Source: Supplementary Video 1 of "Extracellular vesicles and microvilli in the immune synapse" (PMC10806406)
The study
The review discusses how T lymphocytes contact antigen-presenting cells, what their thin surface protrusions (microvilli) do, and how vesicles are released at the contact, the immune synapse.

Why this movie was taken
It is a live example of a cell-to-cell synapse model. Raji cells (blue, CMAC dye), the antigen-presenting cells, were attached to a fibronectin-treated dish and pulsed for 30 min with the superantigen SEE. Jurkat cells, a human model of T helper lymphocytes, were transfected with GFP-CD63 (green) and added. GFP-CD63 marks the membrane of multivesicular bodies (green spots inside the cell) and also the plasma membrane, so green protrusions belong to Jurkat cells. Single panel; a clock in minutes is printed, from 0 to 52 min. Playback is 10 frames per second; no scale is given. White arrows added by the authors mark some microvilli.

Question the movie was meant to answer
How do the surface protrusions and the CD63-positive vesicles of Jurkat cells behave over time, in cells that do or do not contact Raji cells?

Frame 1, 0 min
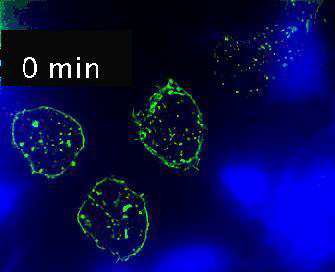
Jurkat T cells are being offered Raji cells as antigen-presenting partners. SEE bridges MHC class II on Raji to the T cell receptor on Jurkat, so many T cells can respond without a specific peptide. Before contact, T cells typically probe their surroundings with actin-supported microvilli, where receptors concentrate in other T cell studies. Once the receptor signals, actin reorganizes at the contact and the centrosome moves toward it, bringing multivesicular bodies that can fuse there and release their internal vesicles as exosomes. GFP-CD63 reports both the multivesicular bodies and the Jurkat surface, so the movie can test whether contact changes either.

At 0 min, three Jurkat cells are rounded, with CD63 along their plasma membrane and multivesicular bodies scattered through the cytoplasm rather than gathered at one side, so none looks polarized. The central one already bears fine protrusions, mostly at one flank and one corner, facing open space; the other two are smoother, with a few short projections. A fourth Jurkat cell abuts a Raji cell. Its puncta seem denser and its protrusions cluster on the Raji side, so a synapse may already be forming, though it lacks a clear outline, probably because the focal plane grazes its surface. The large Raji group nearby has no clear GFP-CD63-positive partner yet.

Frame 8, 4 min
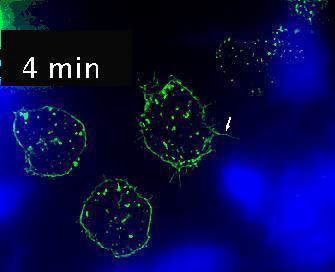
The central Jurkat cell is extending its search into the space toward the large Raji group. A fine microvillus appears on that flank by about 2 min, reaches roughly a third of the cell's width by 3 min (arrow) and persists at 4 min, while its base broadens into a cone. Bundled actin growing at the tip probably drives it, and the base may mark a wider local protrusion, though actin is unlabelled. No contact with Raji is visible, and the cell also extends protrusions elsewhere, so this looks like broad probing. Its multivesicular bodies stay dispersed, with no sign of polarization.

In the left Jurkat cell, one large CD63 compartment reaches the periphery by about 3 min and remains there. One compartment is not collective polarization, and no fusion is shown. The lower cell's protrusions are brief.

Some protrusions I assigned to the fourth Jurkat cell probably belong to another, now visible as a dense punctate patch beyond that Raji cell.

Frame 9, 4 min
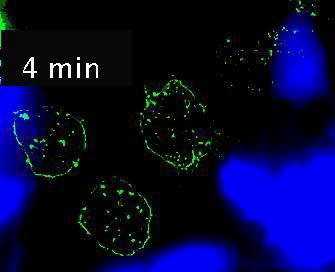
The Jurkat cells show no interpretable change in behaviour within this same clock minute. The central cell's long microvillus and many finer protrusions are no longer resolved, CD63 outlines thin in every Jurkat cell, CMAC strengthens in every Raji cell and the faint background goes black, all in one step. The Raji cells keep their positions, so this is a change in display contrast, which hides dim structures first. I would not read it as microvillus retraction or as loss of CD63 from the membrane, because thin protrusions carry little GFP-CD63 and would be the first to drop out.

The multivesicular bodies are bright enough to stay readable and remain dispersed in the three outlined Jurkat cells, so none has polarized its secretory compartments. The central cell still has CD63-positive structures on its Raji-facing flank, where the microvillus base was, and a few faint specks just beyond it, but a gap to the Raji cell remains. The left cell's upper edge, which holds a large CD63 compartment, seems to overlap the CMAC signal of a Raji cell, but the higher contrast brings out blurred CMAC, so this doesn't show new contact.

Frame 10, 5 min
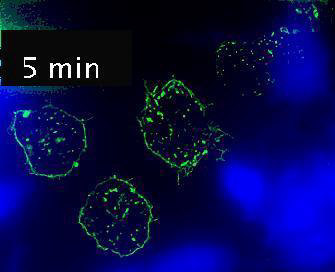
The central Jurkat cell is still probing toward the large Raji group. Its flank there now carries a tuft of fine, partly branched microvilli, one straight and another forked close to the nearest Raji cell. CD63 outlines have returned on all three rounded Jurkat cells while CMAC has dimmed, which supports my reading that the earlier loss was imaging and not retraction. The cone seen at 4 min was probably the base of this tuft, with several actin-supported processes sampling in parallel. The forks could be true branches or crossing microvilli. A narrow gap remains, so contact isn't shown, and other microvilli point away from Raji.

The left cell keeps its large CD63 compartment beside the neighbouring Raji cell, yet its clearest thin protrusion extends from the opposite side and its other multivesicular bodies remain dispersed. Those in the central and lower cells are scattered too, so none shows collective polarization.

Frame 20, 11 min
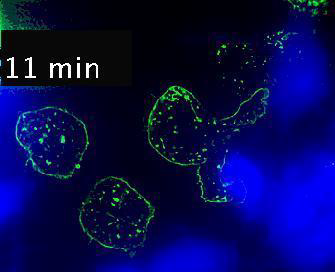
The central Jurkat cell has moved from probing with microvilli to embracing Raji cells. From 6 to 7 min its Raji-facing tuft lengthens and CD63 puncta enter the base. By 8 min the tuft has become two lobes at once: a broad one running along the nearest Raji cell and a narrower one, with a folded tip, reaching toward another Raji cell. By 11 min the first lobe's thin CD63 contour overlaps the CMAC signal of its Raji cell, so contact is now likely, and the second lobe reaches the edge of the other. Branched actin, probably driven by receptor signalling, would spread membrane this way, but the lobes could also begin as migration; the rear has hardly followed so far.

Its far side loses its microvilli, but the non-contacting lower cell becomes smoother too, so contact may not be the cause. Some CD63-positive vesicles enter the lobes, yet a dense group sits at the upper end of the body, so secretory polarization lags behind membrane spreading.

The left cell's large peripheral compartment is gone from its place by 6 min. It may have moved or left focus, so it no longer suggests stable docking.

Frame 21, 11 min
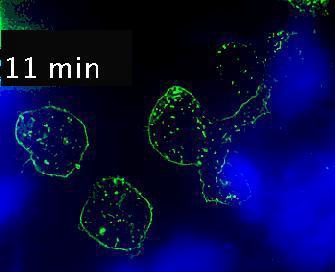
The central Jurkat cell holds its new contact and keeps remodelling membrane there, within the same clock minute. The faint CD63 contour lying over the nearest Raji cell persists and sits slightly farther across it, so the lobe is probably still spreading, though the step is small. Its persistence makes chance overlap less likely, but not impossible. The second lobe stays extended to the other Raji cell while its end becomes narrower and more ragged, as expected if actin is building and withdrawing ruffles at that edge.

A few bright CD63 structures lie farther onto the Raji cell near the first lobe's tip. They could be multivesicular bodies brought forward or folded plasma membrane, and no fusion is visible. The dense CD63 group remains at the upper end of the cell body, so most of the secretory compartment has not followed the lobes.

In the left and lower cells, multivesicular bodies rearrange without gathering on one side, so movement alone does not mean polarization.

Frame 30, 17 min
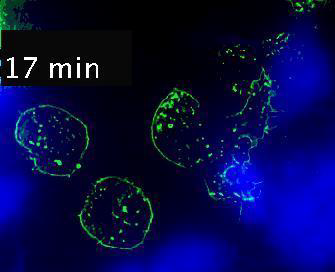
The central Jurkat cell is turning two separate lobes into one broad contact front, and building a lasting structure on the nearest Raji cell. By 13 min the cleft between the lobes has filled, so the CD63-bearing edge runs continuously from the nearest Raji cell to the upper one. Over the nearest Raji cell the smooth contour breaks into loops and branches at 12 to 13 min, then short spikes radiate from it by 14 to 15 min. Contact therefore hasn't ended microvillus formation. By 16 min a bright CD63 patch has condensed there and a separate microvillus hangs below the contact; both remain at 17 min. Branched actin probably spreads the front while bundled actin drives the spikes. The patch could be folded plasma membrane or gathered vesicles. The trailing side stays mostly smooth.

The multivesicular bodies are clearly asymmetric from 13 min, but toward the wrong side for secretion: large, some ring-like CD63 compartments crowd the upper rear of the body. The centrosome probably still lies there, as in a migrating T cell, though it is unlabelled. Small puncta lie between body and front, without net delivery.

The lower and left cells keep dispersed compartments and gain no comparable front, which fits a contact-linked response.

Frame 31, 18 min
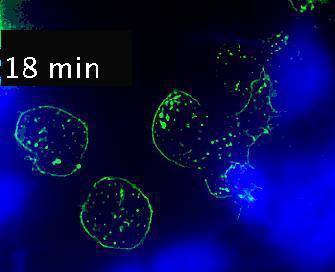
The central Jurkat cell keeps its contact but reshapes the membrane within a minute. Over the nearest Raji cell, the arched folds of 17 min give way to a jagged, branched CD63 edge along that cell's upper border, while the bright CD63 patch and forked microvillus farther across it persist. The edge linking this contact to the upper lobe loses its arch and some of its side spikes, leaving thin, angular membrane between thicker nodes. Rapid actin turnover, with some sites adhering while the membrane between them retracts, could produce this, though a small focus shift could also hide folds. The microvillus below the contact persists and tilts.

Small CD63 vesicles between body and front look more numerous and slightly nearer the front. That hints at forward transport, but one step can't separate delivery from vesicles entering focus, and the large compartments still crowd the upper rear. The secretory pool therefore remains largely unpolarized toward Raji. The left and lower cells only reshuffle their dispersed vesicles.

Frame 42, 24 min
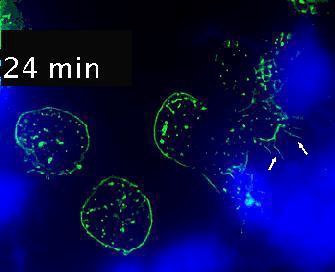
The central Jurkat cell is advancing the middle of its front into the gap between the two Raji cells it touches. By 19 min the membrane linking this part to the nearest Raji cell has parted, so the continuous front I described at 17 min was temporary, at least in this plane. From 20 min the freed edge thickens and moves outward by about a quarter of the cell's width, and by 24 min several microvilli (arrows) fan out from it. The rear barely moves, which favours spreading over migration. Branched actin probably pushes the edge while bundled actin extends the spikes, still sampling beyond the established contacts.

Beside the upper Raji cell, CD63 condenses into a band, then a mesh by 24 min: probably folded membrane, though clustered vesicles could contribute. The bright CD63 patch on the nearest Raji cell persists.

The large compartments shift inward at 22 to 23 min but line the rear again by 24 min. Small puncta near the front don't accumulate, weakening my hint of forward delivery. The left and lower cells make only short protrusions, and their vesicles stay dispersed.

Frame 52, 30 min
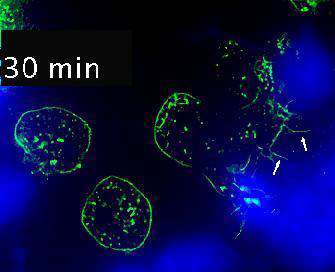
The central Jurkat cell is now holding its spread front and renewing the microvilli on it. The front's advance has largely stalled, yet the microvilli behave differently: the one pointing outward between the two Raji cells persists throughout, while its lower neighbour lengthens at 25 min, is lost during 27 min, and a new one points another way by 30 min (arrows). Bundled actin probably turns over independently at each site, so sampling continues without spreading. On the nearest Raji cell, more fine processes surround the bright CD63 patch. At 28 to 29 min, membrane runs almost unbroken from the body to this contact, supporting their being one cell. Its large compartments clump in the upper body, then line the rear again.

The left cell begins to build a CD63 band along its ruffled, Raji-facing flank from about 28 min. Folded membrane or gathered vesicles would both look like this, so it may be an early contact, still unproven.

From 28 min, the lower cell's vesicles leave a central region, probably over the nucleus, and favour the side nearer the large Raji group by 30 min. A short protrusion also points toward the Raji cell below it at 27 to 28 min, without visible overlap. Spontaneous centrosome movement or cell rotation could explain the asymmetry, but a response to nearby Raji can't be excluded.

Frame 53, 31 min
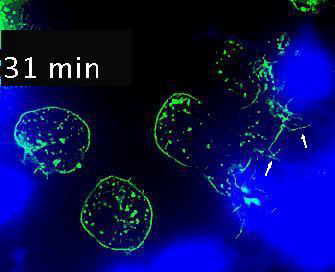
The central Jurkat cell keeps its front in place while its microvilli pivot and regrow. The outward microvillus swings slightly toward the upper Raji cell without changing length much, and the lower one stays a small fork. Local actin turnover would explain such sampling without advance. CD63 brightens in every Jurkat cell and CMAC in every Raji cell in this single step, while the Raji cells stay where they were, so the display contrast has changed; brighter puncta, spikes or overlap can't be read as a response here. Large compartments still crowd the upper rear, so delivery remains unproven.

Beside the upper Raji cell, the CD63 mesh lies above a membrane arc that continues the upper edge of the central cell's second lobe. The mesh and the vesicles above the arc now look like part of another Jurkat cell, so I may have wrongly assigned some of this upper contact to the central cell.

The left cell's Raji-facing flank keeps the CD63 band it gained from about 28 min. Its puncta seem joined into a streak running inward, but at this contrast that isn't evidence of new structure. The lower cell's vesicles remain biased to one side.

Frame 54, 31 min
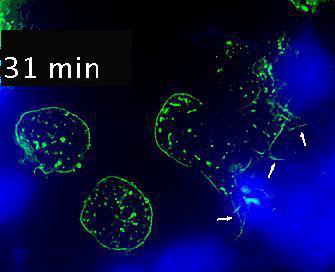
The central Jurkat cell holds its front still while individual microvilli are remodelled within the same clock minute. The small fork at the front's lower corner becomes a single curved process: one branch has probably retracted or folded onto the other as its actin turned over. The outward microvillus keeps its new direction, and the newly marked one below the nearest Raji contact was already there, so sampling sites differ in stability.

The display contrast returns to its earlier level in this step, and with it the CD63 tuft beside the upper Raji cell looks as it did at 30 min. Its apparent loss of spikes is therefore no sign of retraction.

The central cell's upper-rear compartments spread out along the rear membrane, several now elongated. A few bright puncta lie along its lower flank toward the nearest Raji contact, possibly vesicles in transit, though one step cannot show delivery.

The left cell no longer shows the inward streak, but the CD63 band along its ruffled, Raji-facing flank remains about as strong as at 30 min. That keeps early contact possible. The lower cell's vesicles keep their bias.

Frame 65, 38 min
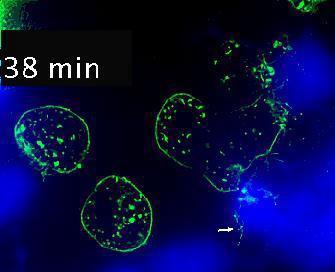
The central Jurkat cell is rejoining its membrane into one continuous contact front. From 34 min a CD63 edge bridges the outer front and the nearest Raji contact, and by 38 min the lobe there has a smooth, rounded end. Contact-driven actin spreading could fill such a gap, with membrane tension then smoothing the edge. The outward microvilli shorten or disappear, although a new one marked at 36 to 37 min leaves short traces. The microvillus below the Raji contact persists but loses its side branch, so not all sampling stops.

A bright CD63 compartment stays in this lobe from 31 min and is gone during 37 min, as the upper part of the CD63 patch just across the contact becomes brighter and rounder. This is the best hint so far of local delivery, but the compartment could also have moved or left focus, and no release is visible. Most compartments remain in the body, now around a cleared region.

The left cell's Raji-facing CD63 band keeps strengthening, to about a third above its 30 min level, and a thin protrusion points toward its Raji neighbour at 37 min. This makes contact more likely. The lower cell's vesicles stay biased to one side without visible Raji overlap.

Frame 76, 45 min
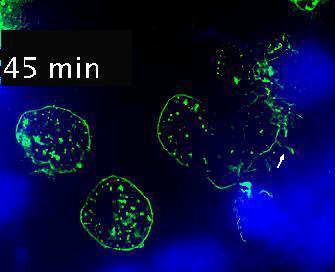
The central Jurkat cell is partly dismantling its continuous front while strengthening its two ends. From 40 to 42 min the linking edge curves inward, and by 45 min the stretch toward the nearest Raji cell is broken into fragments, so the bridge I described at 38 min was again temporary. On that Raji cell, the two bars of the CD63 patch merge into a ring at 42 to 43 min, then a compact hook beside the Jurkat edge, probably as actin contracts around a stable adhesion. A wavy CD63 process that led from the patch across the Raji cell shortens into an arc, separated from it by 45 min. It may still be joined outside this plane, or be membrane left on the Raji cell; T cells deposit microvillus-derived particles on partner cells in other work (PMC6128830).

Near the upper Raji cell, spikes become denser, though the other Jurkat cell may contribute some. The microvillus below the nearest contact lasts throughout, while a new one marked from 43 min has a bright, thickened tip by 45 min; no vesicle release is visible. Puncta between body and front don't accumulate.

The left cell's Raji-facing CD63 band also condenses, with several large compartments now on that half and ruffles below. The lower cell stays smooth, with its vesicles still biased.

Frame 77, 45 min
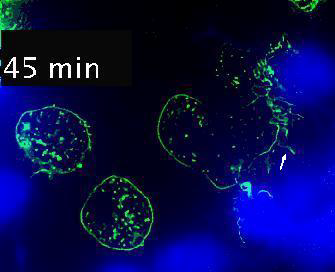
The central Jurkat cell keeps both Raji contacts while its thin membrane keeps shifting within the same clock minute. At the marked microvillus, the bright, thickened tip becomes a short rod of more even width, still joined to the front by a faint stalk. That favours a folded or tilted microvillus tip straightening over a stable bulge or a vesicle, and nothing visibly detaches. The outer edge also traces slightly farther back toward the nearest Raji contact, so some of the fragmentation I described may be membrane slipping in and out of focus.

The compact CD63 patch on that Raji cell and the long microvillus below it persist, consistent with a stable adhesion, probably anchored by actin. Puncta between body and front change position without gathering at either contact, so there is still no evidence of net delivery.

The left cell keeps its Raji-facing CD63 concentration and ruffles below, while the lower cell's vesicles reshuffle but stay biased to one side.

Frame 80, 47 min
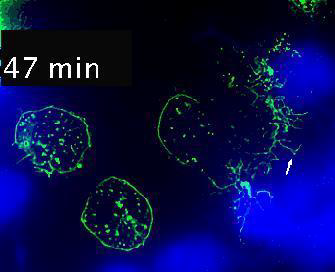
The central Jurkat cell is covering its Raji-facing front with microvilli again, so more than 30 minutes of contact have not ended its sampling. The marked microvillus now runs on an unbroken stalk from the front to a forked, hooked tip reaching farther outward. That fits growth or tilting of an attached process, probably supported by bundled actin, and further weakens the idea of a released vesicle. By 47 min the smooth lower front turns jagged and sprouts branches, while fine processes fan out around the compact CD63 patch on the nearest Raji cell. This burst comes mostly in the last step, when the distant upper Jurkat cell also changes from outline to puncta, so a focus shift may exaggerate it.

CD63 puncta still do not gather at either contact.

The left cell sends a thin protrusion toward its Raji neighbour by 47 min. Its diffuse CD63 patch there weakens, leaving a ring-like compartment, probably a multivesicular body's limiting membrane, so docking or fusion is not shown. The lower cell remains smooth, with its vesicles biased to one side.

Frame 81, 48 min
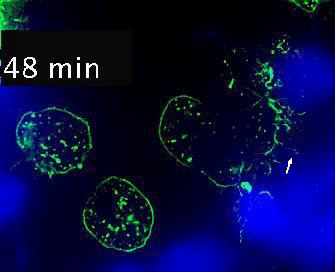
The left Jurkat cell is reshaping its Raji-facing side into a rounded lobe. A notch now separates this lobe from the rest of the cell, and streaky CD63 fills it where the ring-like compartment was. Folded membrane, probably from local actin remodelling, fits the streaks better than vesicle fusion, since the ring may simply have moved or tilted. The lobe has not advanced, but the thin protrusion below it reaches slightly farther toward the lower Raji neighbour, so this looks like continued sampling, with contact still unproven.

The central cell's lower front is smooth again and the marked microvillus is reduced to faint traces. The distant upper Jurkat cell regains its outline in the same step, so the burst of microvilli I described at 47 min was probably largely a focus change. The compact CD63 patch on the nearest Raji cell persists, as expected of stable adhesion, while large compartments remain at the rear. The lower cell's vesicles keep their bias.

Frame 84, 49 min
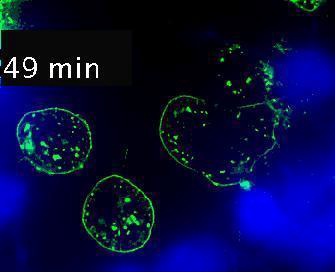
The central Jurkat cell keeps its Raji contacts, and its marked microvillus briefly reappears on a thin stalk before fading again, so its near disappearance at 48 min was probably not retraction. In the last step the fine processes around both contacts, the long microvillus below the nearest Raji cell and the left cell's ruffles all disappear while the cell outlines sharpen. A focal shift, probably toward mid-cell, explains this better than simultaneous actin collapse in separate cells. The compact CD63 patch persists through it, so this adhesion probably has some depth.

Several CD63 puncta now lie just behind that contact, but this plane could simply reveal them, and others still line the rear. A straight membrane line sharpens between the central cell and the compartments above it, supporting a separate upper Jurkat cell.

The left cell now shows large CD63 compartments on its Raji-facing side, and its notch is gone, so the lobe I described was probably a fold at another depth. The lower cell's larger compartments stay biased to one side.

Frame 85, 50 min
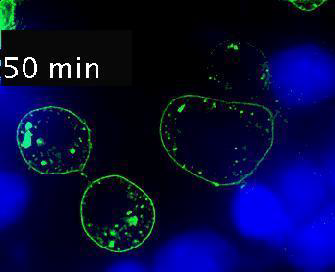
The central Jurkat cell now appears as a closed body with one smooth CD63 outline, drawn out toward the Raji cells. Raji cells sharpen in the same step, so the plane has probably reached mid-cell, and the lost lobes and microvilli need not have retracted. They probably lie nearer the fibronectin-coated dish, so the fine ruffles may partly be adhesion to the dish. The main spreading isn't only that: at this level too the body spans about 1.6 times its width at 0 min, and its outline nearly matches the one seen a step earlier, so the whole cell has lengthened toward Raji. Only traces of the compact CD63 patch remain beside the nearest Raji cell, suggesting a narrow contact at this level.

A faint separate outline above now shows that much of the CD63 tuft beside the upper Raji cell belongs to another Jurkat cell. The central cell's compartments ring a large clear region, probably the nucleus, without gathering toward Raji.

The left cell's large CD63 compartments form a dense cluster on its Raji-facing side, its best sign of secretory polarization, though fusion isn't visible. A thin process links its opposite side to the lower Jurkat cell, whose vesicles lie on the side facing the lower Raji cells, across a small gap, so an influence from Raji can't be excluded.

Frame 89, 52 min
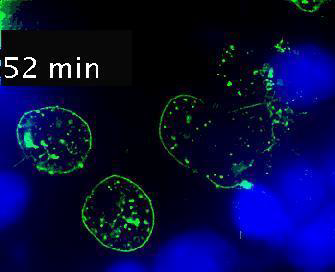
The central Jurkat cell still has its Raji-facing protrusions. Within a single step at 51 min, its compact CD63 patch on the nearest Raji cell returns in the same place and the branched membrane toward the upper Raji cell returns almost where it was. Every Jurkat cell changes in that step, so the plane has probably moved back toward the dish; this confirms that their loss at 50 min was not retraction. The CMAC picture doesn't change with it and still shows the mid-cell Raji outlines, so fine overlap can't be judged here. A faint trace also returns where the isolated CD63 arc lay on the Raji cell, so that membrane probably persists there. A hazy CD63 area lies just behind the compact patch through 52 min, perhaps vesicles or folded membrane, but most puncta remain dispersed, so secretory polarization remains unproven.

The left cell's dense Raji-facing CD63 cluster stays visible in both planes, strengthening the case for real polarization, although other large compartments lie elsewhere and no fusion is seen. The process joining it to the lower Jurkat cell is complete at 51 min, then vanishes with the focus shift, so it needn't have broken.

The lower cell's vesicles spread more widely in this plane around a clear region, probably the nucleus, so part of its apparent bias reflected where the cell was sectioned.

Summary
T cells search for antigen-presenting cells with actin-supported microvilli. In other work, receptor signalling then spreads the contact and draws the centrosome and multivesicular bodies toward it for exosome release. Here the superantigen SEE on Raji cells could trigger those steps in Jurkat cells.

At 0 min, the three outlined Jurkat cells are rounded with dispersed CD63 vesicles. The central cell probes toward Raji from 2 to 5 min and extends two lobes by 8 min, which lie on or beside Raji cells by 11 min. Its front advances by more than one cell width until about 27 min, while its rear follows by only about a fifth, so it mainly lengthens toward Raji. The front joins and parts between 13 and 45 min while microvilli grow, pivot and disappear. A bright CD63 patch on the nearest Raji cell appears by 16 min, becomes compact by 45 min and is there at 52 min. Its large vesicles crowd the rear from 13 to 31 min, then thin out without clearly gathering at the front.

The left cell builds a Raji-facing CD63 band from about 28 min. The lower cell, without visible Raji overlap, stays rounded and mostly smooth. Focal shifts, especially at 49 to 51 min, explain some apparent losses, and single-step brightness changes at 4 and 31 min are display contrast. Some fine ruffles may be adhesion to the dish.

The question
The movie answers this partly. Microvilli are present before contact (0 to 5 min) and continue at the Raji-facing front, where some turn over within minutes and others last longer. The lower cell makes only brief, short protrusions. This suggests that contact sustains protrusion, but one such cell is a weak control, especially as Raji cells lie close below it.

The vesicle answer is less clear. CD63 vesicles move in all cells; the left cell shows the best Raji-facing cluster (50 to 52 min), yet the central cell shows no convincing net delivery. The lower cell's vesicles become biased from 28 min toward sides where Raji cells lie, without visible contact. In helper synapses the centrosome can take from minutes to hours to dock (PMC5897431), so 52 min may be too short. No fusion or exosome release is visible.

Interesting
First, spreading and secretory polarization seem separable: the central cell spreads widely with vesicles at its rear, while the left cell clusters CD63 with little spreading. Signal strength or timing might set each step. I am moderately confident in the difference, less in its cause. Imaging the centrosome and calcium in 3D, with and without SEE, would test it.

Second, the central cell's CD63 patch lasts about 36 min, longer than many nearby microvilli, and an arc of CD63 membrane separates from it on the Raji cell by 45 min. The patch could be a stable adhesion, folded membrane or docked vesicles; the arc could be membrane transferred to Raji, as microvillus particles are in other work (PMC6128830). I am confident that the patch persists, but not of either identity. Labelling F-actin and LFA-1, with pH-sensitive CD63 to report fusion, and following the arc in 3D would separate these.

Third, microvilli on one front have very different lifetimes: some last a few minutes, but the one below the nearest Raji contact is seen for about 25 min (24 to 49 min). Long-lived ones may be anchored to Raji or the dish while others sample. I am fairly confident of the variation, although focus affects it. Fast volumetric imaging of F-actin and T cell receptors would test whether engagement stabilizes them.

